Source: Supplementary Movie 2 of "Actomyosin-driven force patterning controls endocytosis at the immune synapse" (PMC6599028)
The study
The authors place primary naive B cells from mouse spleen, whose B-cell receptor recognises hen egg lysozyme (HEL), on soft polyacrylamide gels (about 500 Pa) and use traction force microscopy to map, over time, the forces the cells exert on the gel.

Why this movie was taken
It compares a gel coated with the specific antigen HEL (right) with a control gel coated with bovine serum albumin, BSA (left). The pictures are computed maps, not direct images of cells: fluorescent beads in the gel are tracked by spinning disk confocal microscopy and stress is calculated from their displacement. Colour most likely shows stress magnitude (dark blue lowest, through cyan and yellow to red); no colour scale is printed. Black arrows are vectors, probably of stress or bead displacement; the white line is presumably the cell outline. Recording began before cells arrived. Clock in min:s, 00:00 to 20:00, about 5 s per frame. Scale bar 2 µm.

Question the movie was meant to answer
How does the stress under a B cell change over time, and does it depend on the coating of the gel?

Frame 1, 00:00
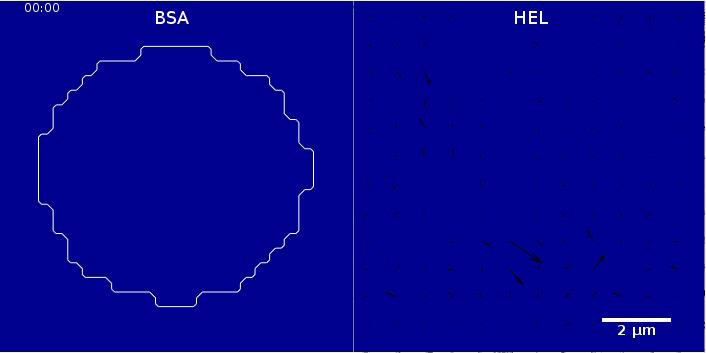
A naive B cell samples antigen on surfaces with its B-cell receptor. In other work, receptor binding to surface-held antigen triggers Syk-family kinase and calcium signalling, actin-driven spreading and then myosin II-dependent contraction. Together these form an immune synapse, where the cell gathers antigen and can pull it off for uptake; mechanical extraction by naive B cells is strongly impaired when myosin IIa is inhibited (PMC6917489). Such pulling must be balanced by the substrate, so a gel of about 500 Pa deforms and its beads report the force. Here the HEL-specific cells meet either their antigen or BSA, which their receptor should not recognise, so the comparison asks whether force needs antigen engagement or merely contact.

At the start neither map shows cell-generated load, but the two blanks probably mean different things. On BSA there is not a single vector, inside or outside the outline, although real bead tracking always carries some noise. This moment is therefore probably the reference from which later displacement on BSA is measured, and its zero is by construction. The BSA outline, about 8 µm across, is a plausible size for a B cell, but it may be a fixed mask, so it does not prove that a cell has landed. On HEL there is no outline, and the few short vectors are scattered without converging on a common centre as a contracting cell's would. They probably reflect bead-tracking noise or slight gel drift, although a first glancing touch cannot be excluded.

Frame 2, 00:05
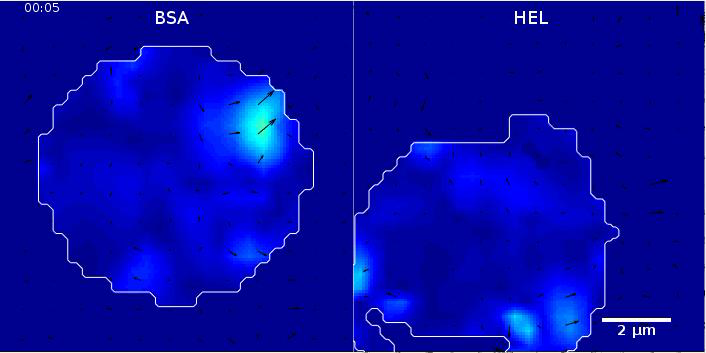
The B cell on HEL now registers as a footprint at least 7 µm wide, with an irregular, lobed edge. Active spreading could hardly produce that within 5 s, so the cell has probably just settled into detection, or the segmentation has only now picked it up. Its load is weak and patchy, mostly near the margin, and the few vectors share no centre, so organised contraction is not evident.

The strongest stress is actually on BSA: one patch about 1–2 µm across near the edge, with vectors pointing outward. Inward actomyosin pulling would point the other way, so this is more likely a push or glancing contact, or tracking noise. So far, antigen gives no mechanical advantage.

Stress appears only inside the outlines, although vectors also lie outside, so the blank HEL map at 00:00 may reflect a missing mask rather than proven absence of load. The unchanged BSA outline strengthens the suspicion of a fixed mask.

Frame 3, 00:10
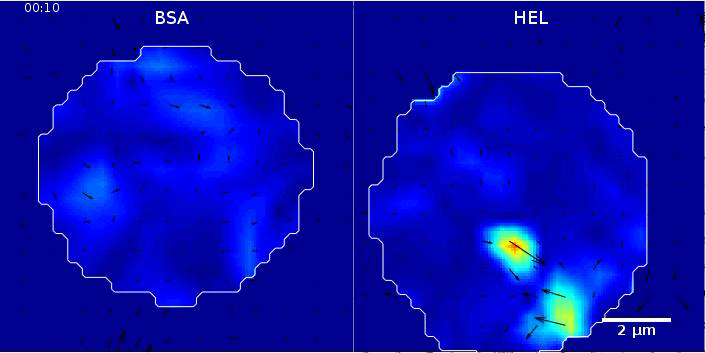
The B cell on HEL is still settling into place as its first strong loads appear, so pulling on antigen cannot yet be separated from landing. Two of its edges have moved about 1 µm in the same direction within 5 s, and the outline is rounder and about 8 µm wide. Two stress foci, each about 1–2 µm across and roughly 2.6 µm apart, have arisen in one off-centre part of the footprint, and their main vectors point toward each other. Opposed forces of this kind are what a small contractile unit would exert, probably actin, with or without myosin II, coupled to antigen-bound receptors.

However, the inner focus lies where a vector of the same direction already stood at 00:00, before any outline was drawn, and where none was evident at 00:05. Either the cell had already touched the gel there, or a bead is being tracked ambiguously. The focus nearer the margin lies where weak vectors pointed outward 5 s ago and now points inward, so a push may have given way to a pull, with the same reservation. Most of the contact remains unloaded.

On BSA, the earlier peripheral patch has vanished, leaving weak, disorganised stress, which fits noise or a glancing contact. This is at most a hint of antigen-dependent force. Because the HEL outline is redrawn between frames, the fixed-mask suspicion applies only to BSA.

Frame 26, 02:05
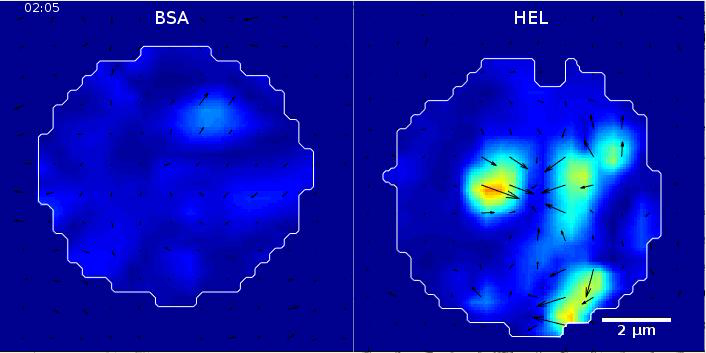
The B cell on HEL is now pulling across the middle of its contact, after nearly two minutes of settling and intermittent force. Its footprint wandered by about 1 µm until roughly 00:45 and then stayed put, perhaps because antigen-bound receptors had begun to hold it. The pair of foci at 00:10 did not last. Local loads rose and faded within tens of seconds, including an outward one at the margin at 00:30 and a near-quiet spell from 00:50 to 01:00. Opposed inward vectors appeared weakly near the centre at 01:25, strengthened at one flank at 01:30, lost their balance by 01:45, and now return stronger across a gap of about 2.8 µm. This probably reflects actomyosin, coupled to antigen-bound receptors, engaging, slipping and re-engaging before it organises. Contraction is still incomplete: a marginal focus pulls outward and another roughly along the edge. The footprint remains about 8 µm wide, so force has grown without net spreading.

On BSA, a moderate outward patch briefly exceeded HEL at 00:50, then faded. Until about two minutes the average load on the two gels was indistinguishable, so the coordinated convergence now is the first good evidence of antigen dependence.

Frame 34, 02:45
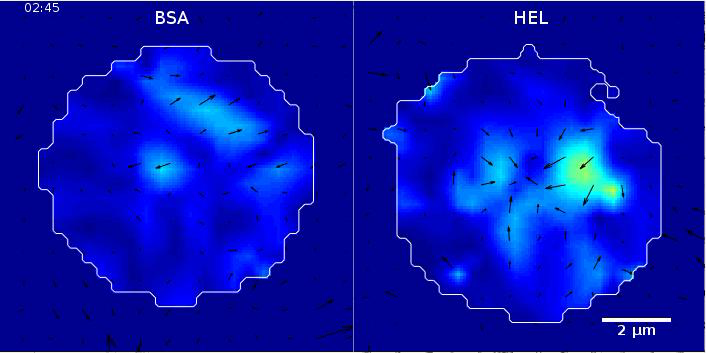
The B cell on HEL is turning its two-sided pull into a more radial one: inward force now comes from below as well as from both flanks, converging on a lightly loaded centre. This pattern has largely persisted for 40 s, although sideways and outward pulls disrupted it around 02:25. The individual hot spots are much shorter-lived, most changing within 5–10 s, and peak stress is now lower than at 02:05. That earlier peak was therefore a burst rather than a step in steady growth; what has improved is coordination.

A plausible cause is a lasting centripetal actomyosin flow whose links to antigen-bound receptors keep breaking and re-forming. Near the margin, a separate focus flared outward or along the edge at 02:25 and 02:40, so some local activity still escapes the central pull.

On BSA, weak-to-moderate patches come and go, and the two main ones now point apart. Similar vectors outside the outline suggest that noise or drift contributes, and no common contraction centre has formed.

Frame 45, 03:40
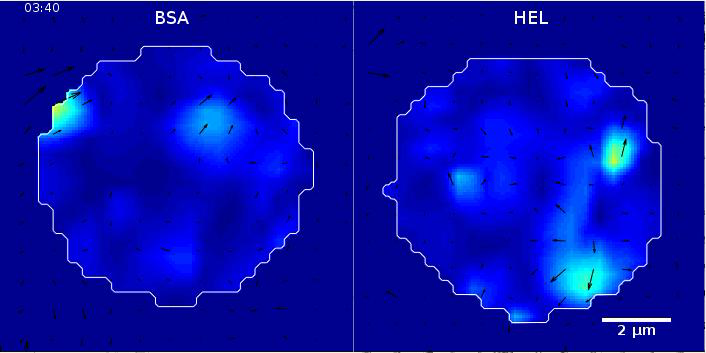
The B cell on HEL is pulling in bursts: its radial contraction lapses, rebuilds within seconds, then lapses again. Central convergence weakened by 02:55 while a marginal focus pulled outward, re-formed by 03:05 and peaked around 03:20, when both flanks pulled inward. By 03:30 the strongest pull had moved to another sector, and at 03:40 convergence has largely gone, leaving two peripheral foci directed outward or along the edge. The footprint stays about 8 µm wide, so force falls without obvious detachment or retraction.

Actomyosin probably contracts in pulses, or its links to receptor-bound antigen break together under load; antigen extraction would also release the gel, but antigen is not visible here. My "lasting centripetal flow" at 02:45 was too steady: the direction recurs, but the traction is intermittent.

On BSA, a brief outward focus at 03:20 rivals HEL's strength, so peak stress alone does not separate the two. A weaker off-centre patch persists, pointing outward, and the new edge patch shares its direction with vectors outside the outline, suggesting drift or tracking error. Only HEL repeatedly rebuilds a shared centre.

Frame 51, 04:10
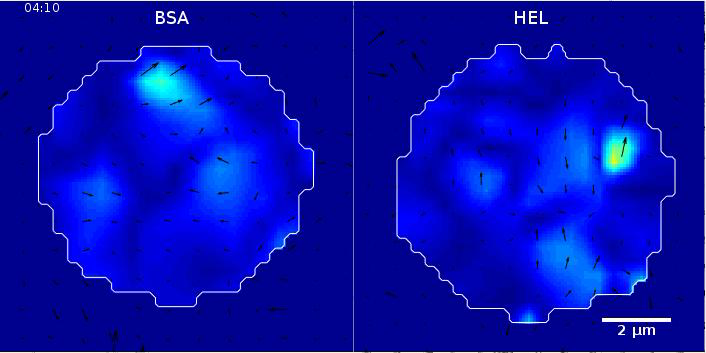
The B cell on HEL has not rebuilt its strong radial contraction; over these 30 s it loads only scattered sites, then recovers a weak two-sided pull. At 04:10 modest vectors oppose each other across about 2.8 µm near the centre, and the lower load, outward at 03:40, 03:45 and 04:00, now points inward. The footprint stays about 8 µm wide, so the cell has neither spread nor let go.

The strongest load, along the margin, vanished and returned at nearly the same place and direction at 03:40, 04:00 and 04:10. The cell could be tugging repeatedly on one antigen-bound receptor cluster, but a bead tracked ambiguously would also switch like this.

On BSA, load likewise alternates between two recurring outward patches, which favours tracking ambiguity. Weak opposed inward vectors also appear there at 03:45 and 04:10, so my claim that only HEL repeatedly rebuilds a shared centre was too strong. During this lull, the two surfaces are barely distinguishable mechanically.

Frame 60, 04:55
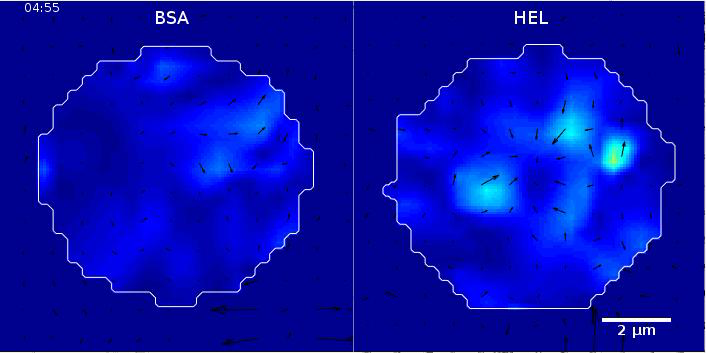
The B cell on HEL breaks its lull with another contractile burst, now recruiting most of the contact. Inward pull builds from the left flank and from below by 04:25, adds a loaded band on the right by 04:30, and by 04:40 converges from nearly every side on a lightly loaded centre. Within 15 s it has weakened, but at 04:55 both flanks still oppose each other, so contraction has relaxed rather than stopped. The footprint stays about 8 µm wide. Pulsed actomyosin coupled to antigen-bound receptors probably explains this recurrence; similar peaks around 02:05 and 03:20 hint at an interval of 75–80 s, but three bursts cannot establish a rhythm.

The right marginal focus alternates between two sites about 1 µm apart with opposite directions, which makes repeated tugging on one receptor cluster less likely than I suggested at 04:10, and tracking ambiguity more likely.

On BSA, scattered patches switch on and off without forming a comparable radial pull, restoring the contrast lost during the lull.

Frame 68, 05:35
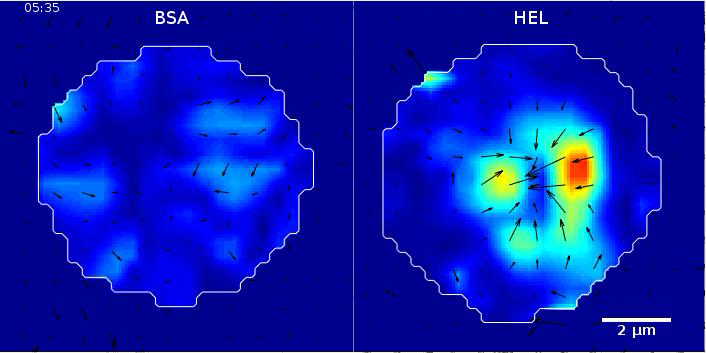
The B cell on HEL has moved from moderate contraction to the strongest coordinated pull so far. A ring of inward force persists to 05:10. By 05:15 it sharpens into three foci, on both flanks and below, and at 05:20 the right flank nears the top of the scale. Most of this load is lost by 05:30, yet by 05:35 intense foci about 2.2 µm apart again oppose each other, with further inward pull from above and below. The footprint stays about 8 µm wide, so the cell is pulling harder without net spreading.

So rapid a recovery suggests that the contractile network stays assembled while its myosin activity, or its links to receptor-bound antigen, fluctuates. The lopsided maps at 05:20 and 05:30 probably miss some balancing load. Peaks now only 15–20 s apart undercut the 75–80 s interval I suggested at 04:55.

On BSA, two brief patches at 05:10 point in different directions, one inward and one outward; the weak opposed vectors at 05:35 carry far less stress than on HEL.

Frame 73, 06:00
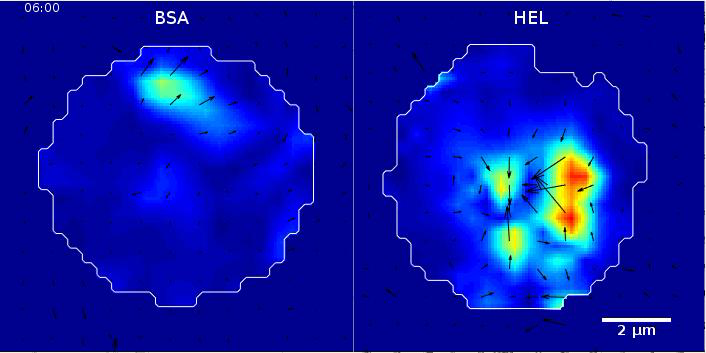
The B cell on HEL is now sustaining its contraction by shifting load among several anchor sites, rather than dropping back to a lull after each burst. Inward pull surrounds a lightly loaded centre for most of the interval, although it becomes lopsided around 05:50. The right flank splits into two sites by 05:40 and its upper one fades by 05:50, lowering peak stress, but its lower site intensifies at 05:55. By 06:00 both are near the top of the scale, about 1.3 µm apart, opposed by two weaker foci about 2 µm across the centre.

Probably one contractile actomyosin network pulls through several antigen-bound receptor clusters, so slip at one leaves the others loaded. The lower-left focus lasts about 20 s while its pull turns from sideways to inward, outlasting the 5–10 s I gave most hot spots at 02:45. As this stronger phase begins, the footprint drops from about 50 to 46 µm² and stays there, so the edge may be drawn in slightly, although the change is near the resolution of the stepped outline.

On BSA, a near-quiet spell ends with two strong patches pointing apart at 05:55; one is gone 5 s later, the other still points outward. Strong stress therefore still appears there, but without convergence.

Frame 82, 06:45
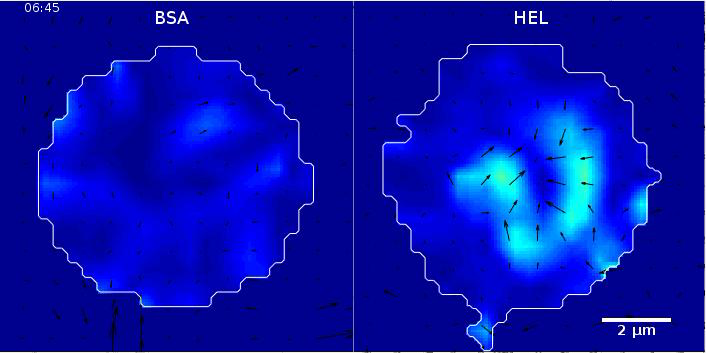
The B cell on HEL keeps returning its contraction to the same region, but the force drains almost completely once and recovers. At 06:10 the right flank briefly points outward while strong inward pull persists below, so load redistributes without falling. By 06:15 three foci again converge, then the load drains over about 15 s to a weak inward pull at 06:30, barely above BSA. It returns unevenly at 06:35, with one focus at the lower left pulling sideways and another at the margin, and only at 06:40 does the right flank reload and convergence resume. At 06:45 that peak has dropped, leaving moderate traction along a horseshoe whose arms oppose each other across about 2.4 µm. My 06:00 claim that load-shifting prevents lulls was too strong: what persists is where the cell pulls, not how hard.

An actomyosin network that stays assembled while its activity or antigen links fluctuate would explain this; the horseshoe may reflect load shared among more receptor clusters. The footprint stays near 8 µm, and its thin marginal projection may be a segmentation artefact.

On BSA, two patches return almost identically at 06:15 and 06:30, pointing outward, which suggests displacement or tracking bias fixed to the gel. By 06:45 BSA is nearly quiet, while HEL still shows convergent load.

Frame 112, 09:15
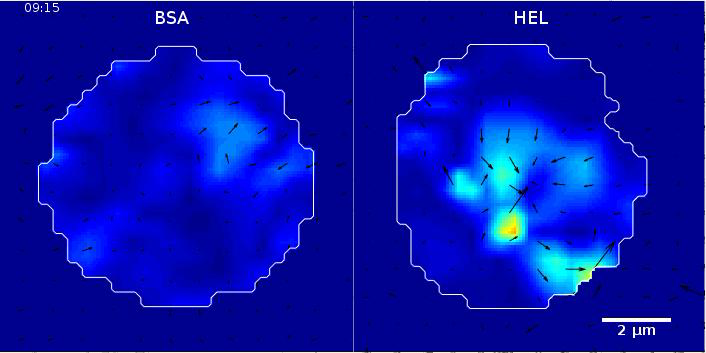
The B cell on HEL almost completely unloads its antigen contact, then rebuilds a strong contraction around the same central region in about 20 s. From 07:05 to 07:20 only weak spots remain, no stronger than on BSA, with no convergence, so for that time the inward direction is lost as well as the force. Both flanks pull inward again by 07:30, and at 07:40–07:45 traction from nearly every side peaks near the top of the scale, the strongest convergence so far. It weakens again by 08:15, with one flank pointing outward at 08:20, and then rebuilds until at 09:00 inward force nearly closes into a ring. By 09:15 the right flank has weakened, the strongest pull has moved lower left, and a marginal focus points outward.

The footprint stays about 7.5–8 µm wide throughout, so the cell probably disengaged its force without detaching: myosin activity fell, or antigen links failed together, while spatial organisation was retained. So rapid a return to near-maximal force argues against assembling the network anew. Antigen extraction remains possible but unseen.

On BSA, single strong inward foci at 08:00 and 08:25 lack opposing partners and are gone within 5 s. A weak patch often points outward at the same place, more consistent with residual gel displacement or tracking bias than contraction.

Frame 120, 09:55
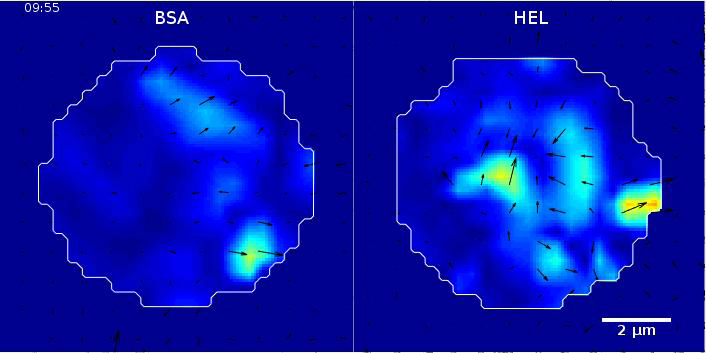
The B cell on HEL keeps contracting around the same centre, but the sectors carrying the load change within seconds. Both flanks pull inward at 09:20, and by 09:30 traction nearly encircles a lightly loaded core. This ring breaks into separate foci by 09:40; at 09:50 most force comes from below, and by 09:55 the flanks carry load again about 2.3 µm apart, the right pulling inward and the left partly sideways. An actomyosin network that outlives its individual antigen links probably explains this, with no net spreading of the roughly 7.5–8 µm footprint.

The lower focus reverses from inward to outward within 5 s at nearly the same place, so some foci I called anchor sites at 06:00 may reflect tracking ambiguity. The strongest load at 09:55 is outward at the margin, possibly a local protrusion or an edge error.

On BSA, the persistent outward patch strengthens briefly at 09:40, and a stronger one appears at 09:55, again without shared convergence. The contrast remains organisation, not isolated peaks.

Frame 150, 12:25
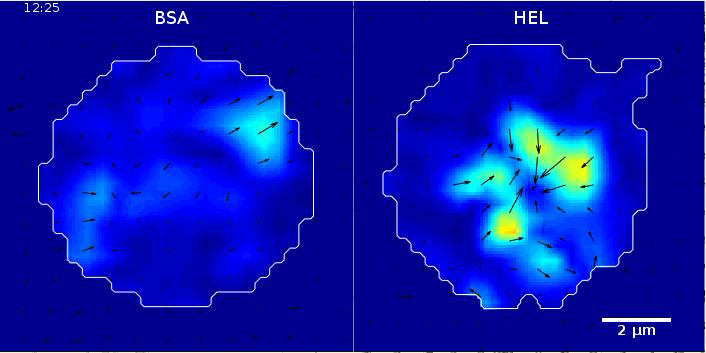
The B cell on HEL stays in a strong contractile phase for much of this interval, then briefly loses part of its load and rebuilds it within 10 s. Inward traction is already strong by 10:10. Its heaviest site passes from the right flank at 10:10 to the left at 10:15–10:20, and a near-complete ring follows by 10:45. By 11:10 the flanks oppose each other near the top of the scale, about 2.1 µm apart. After a short weakening at 11:30, load shifts toward the upper contact, which dominates by 11:45. At 12:00 only one strong sideways focus remains, yet by 12:10 inward pull is back, the upper contact nears the top of the scale at 12:15, and at 12:25 four foci pull toward roughly the same centre.

Actomyosin probably keeps its layout while myosin activity or antigen links lapse. The outer contact carries little stress and the footprint changes little, so contraction is concentrated in the inner part of the synapse. A lower focus recurs pointing outward at 09:55, 12:00 and 12:25, perhaps a local push or a tracking bias.

On BSA, a patch now points inward at one edge, but in the same direction as the persistent outward patch opposite. That suggests shared displacement or drift rather than contraction.

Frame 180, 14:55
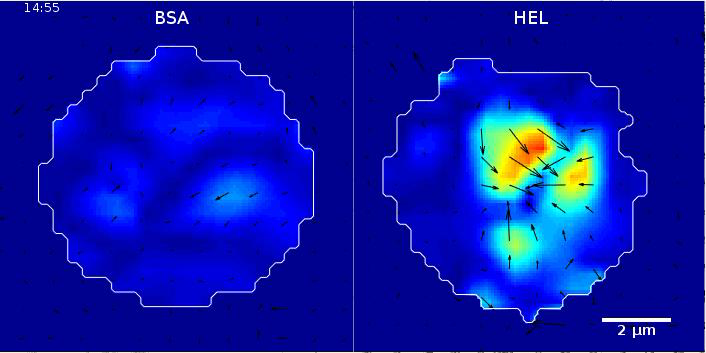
The B cell on HEL nearly releases its load twice and each time pulls again, so almost 15 minutes in it still has working motors and enough anchored antigen to pull hard. A weak, scattered spell around 12:45–12:55 gives way to inward traction that nearly encircles the centre by 13:15 and at 13:40 is as strong and convergent as any so far. It weakens at 14:05 while still converging, recovers partly at 14:15, and from 14:25 to 14:40 is no stronger than BSA. By 14:55 the upper contact nears the top of the scale, with the right flank and the lower contact also pulling inward.

The weak but convergent stage at 14:05 suggests that tension fell across the actomyosin network, probably through reduced myosin activity or many links slipping, rather than through loss of one dominant anchor. Weak marginal patches outlast the central load at 14:30, so they are either mechanically separate or edge errors.

BSA also shows strong isolated foci: one pointing inward at 12:40–12:45, one at an edge at 13:30–13:35 and one near the top of the scale at 13:50, briefly exceeding HEL. None lasts longer than about 10 s or meets an equal opposing partner. The inward site had pointed outward at 09:55, so tracking ambiguity is likelier than a cell's pull. Two weak patches face each other about 3.5 µm apart at 14:55, far below HEL.

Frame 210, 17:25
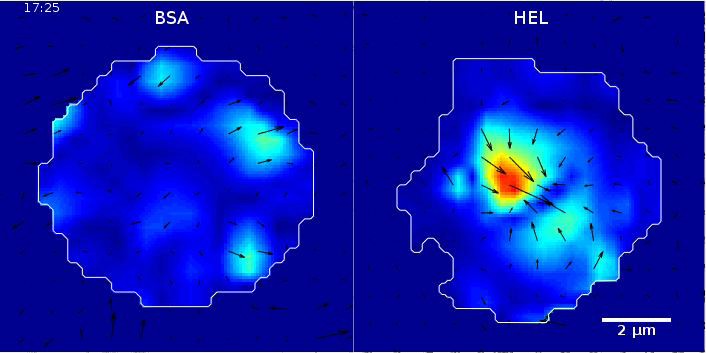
The B cell on HEL lets a strong contraction fall, rebuilds it in full, then concentrates its heaviest pull on one side. Both flanks oppose strongly at 15:10, but from 15:20 to 15:40 only moderate, partly disorganised traction remains. The left flank recovers by 15:45, and an inward ring forms by 15:50, weakens briefly at 16:15, and is strongest between 16:30 and 16:40. At 17:00 the left flank nears the top of the scale; it gives way at 17:05 to weaker foci above and below, and at 17:25 it is back at almost the same spot, opposed by weaker, broader traction from the right and below.

A small, heavily loaded patch can be balanced by lower stress over a larger area, so one actomyosin network may be pulling on a dense receptor–antigen cluster against many sparser links. Because the site drops out and reloads, it is better read as a preferred site than as a continuous anchor. The footprint becomes more indented and slightly smaller, but stays near 7.5–8 µm wide, so large-scale retraction is not evident.

On BSA, the strongest focus so far appears for a single frame at 15:55, near the top of the scale and above HEL's peak. It repeats the place and direction of the 13:50 focus and has no comparable opposing partner, which fits a bead-tracking error better than contraction. Another brief focus at 17:15 points outward, as does the recurring patch through 17:25.

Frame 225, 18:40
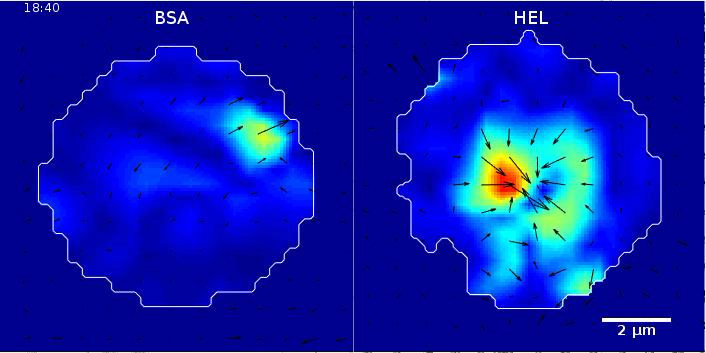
The B cell on HEL keeps passing the heaviest load between anchor regions, lets go almost completely once, and recovers within 10 s. The left flank, near the top of the scale until 17:30, gives up its peak by 17:40, when the upper and lower contact oppose each other instead. It reloads at nearly the same spot by 17:50, joins a partial ring at 18:00, then yields at 18:15 to an upper focus pulling sideways with little visible counterforce. At 18:20 almost all load is gone; by 18:30 both flanks balance strongly, and at 18:35–18:40 the left peak is back, opposed by a broad arc about 2.3 µm away.

The left site therefore behaves as a preferred site, loaded intermittently. Receptor–antigen links there may slip and rebind, or survive while actomyosin tension shifts elsewhere. The loss at 18:20 follows directly on the lopsided pull at 18:15, so a yielding anchor may have relaxed the whole network, although a drop in myosin activity would look the same. The footprint stays near 7.7 µm wide, so the cell unloads without visibly detaching.

On BSA, load is mostly weak from 17:50 to 18:20, but at 18:25 an edge focus nears the top of the scale for one frame, exceeding HEL during its recovery, without an equal opposing partner. The familiar outward patch returns by 18:35.

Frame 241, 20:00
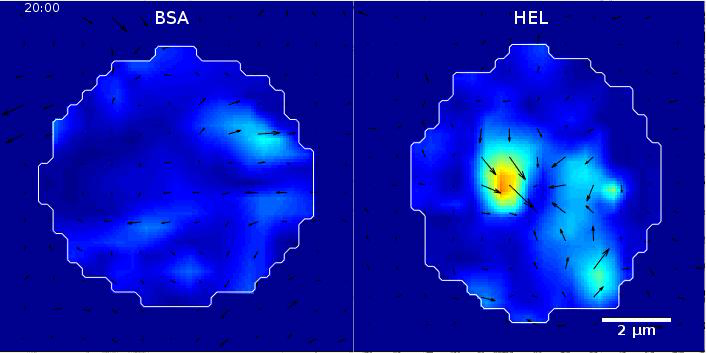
The B cell on HEL makes its strongest contraction of the recording, then loses load unevenly, and is still pulling when the recording ends. Traction is heavy on nearly all sides from 18:45 to 19:20: at 18:55 it encircles the centre, by 19:05–19:10 the left flank has dropped out and the upper contact pulls obliquely, and at 19:15 a heavily loaded ring carries the highest total load of the movie. It then breaks into separate foci and drains to weak traction at 19:55; at 20:00 the left flank has reloaded alone, opposed by a weak arc about 2.3 µm away.

The left site has reloaded repeatedly, supporting a preferred anchor, probably dense receptor–antigen links under fluctuating actomyosin tension. That the peak comes so late means the cell has not used up its antigen or its motors; over the recording its bursts have grown rather than decayed. The footprint, about 7.3 by 8 µm, shows no clear retraction, so the late fall is probably another partial relaxation, though the movie ends too soon to tell.

On BSA, the outward patch lapses at 19:05 and returns, an edge focus pointing outward nears the top of the scale at 19:15 for one frame, and at 19:35 a second patch points nearly the same way as the first, favouring drift or tracking bias. In this pair, antigen is associated with recurrent, centripetal force from about two minutes onward, while isolated peaks occur on both gels.

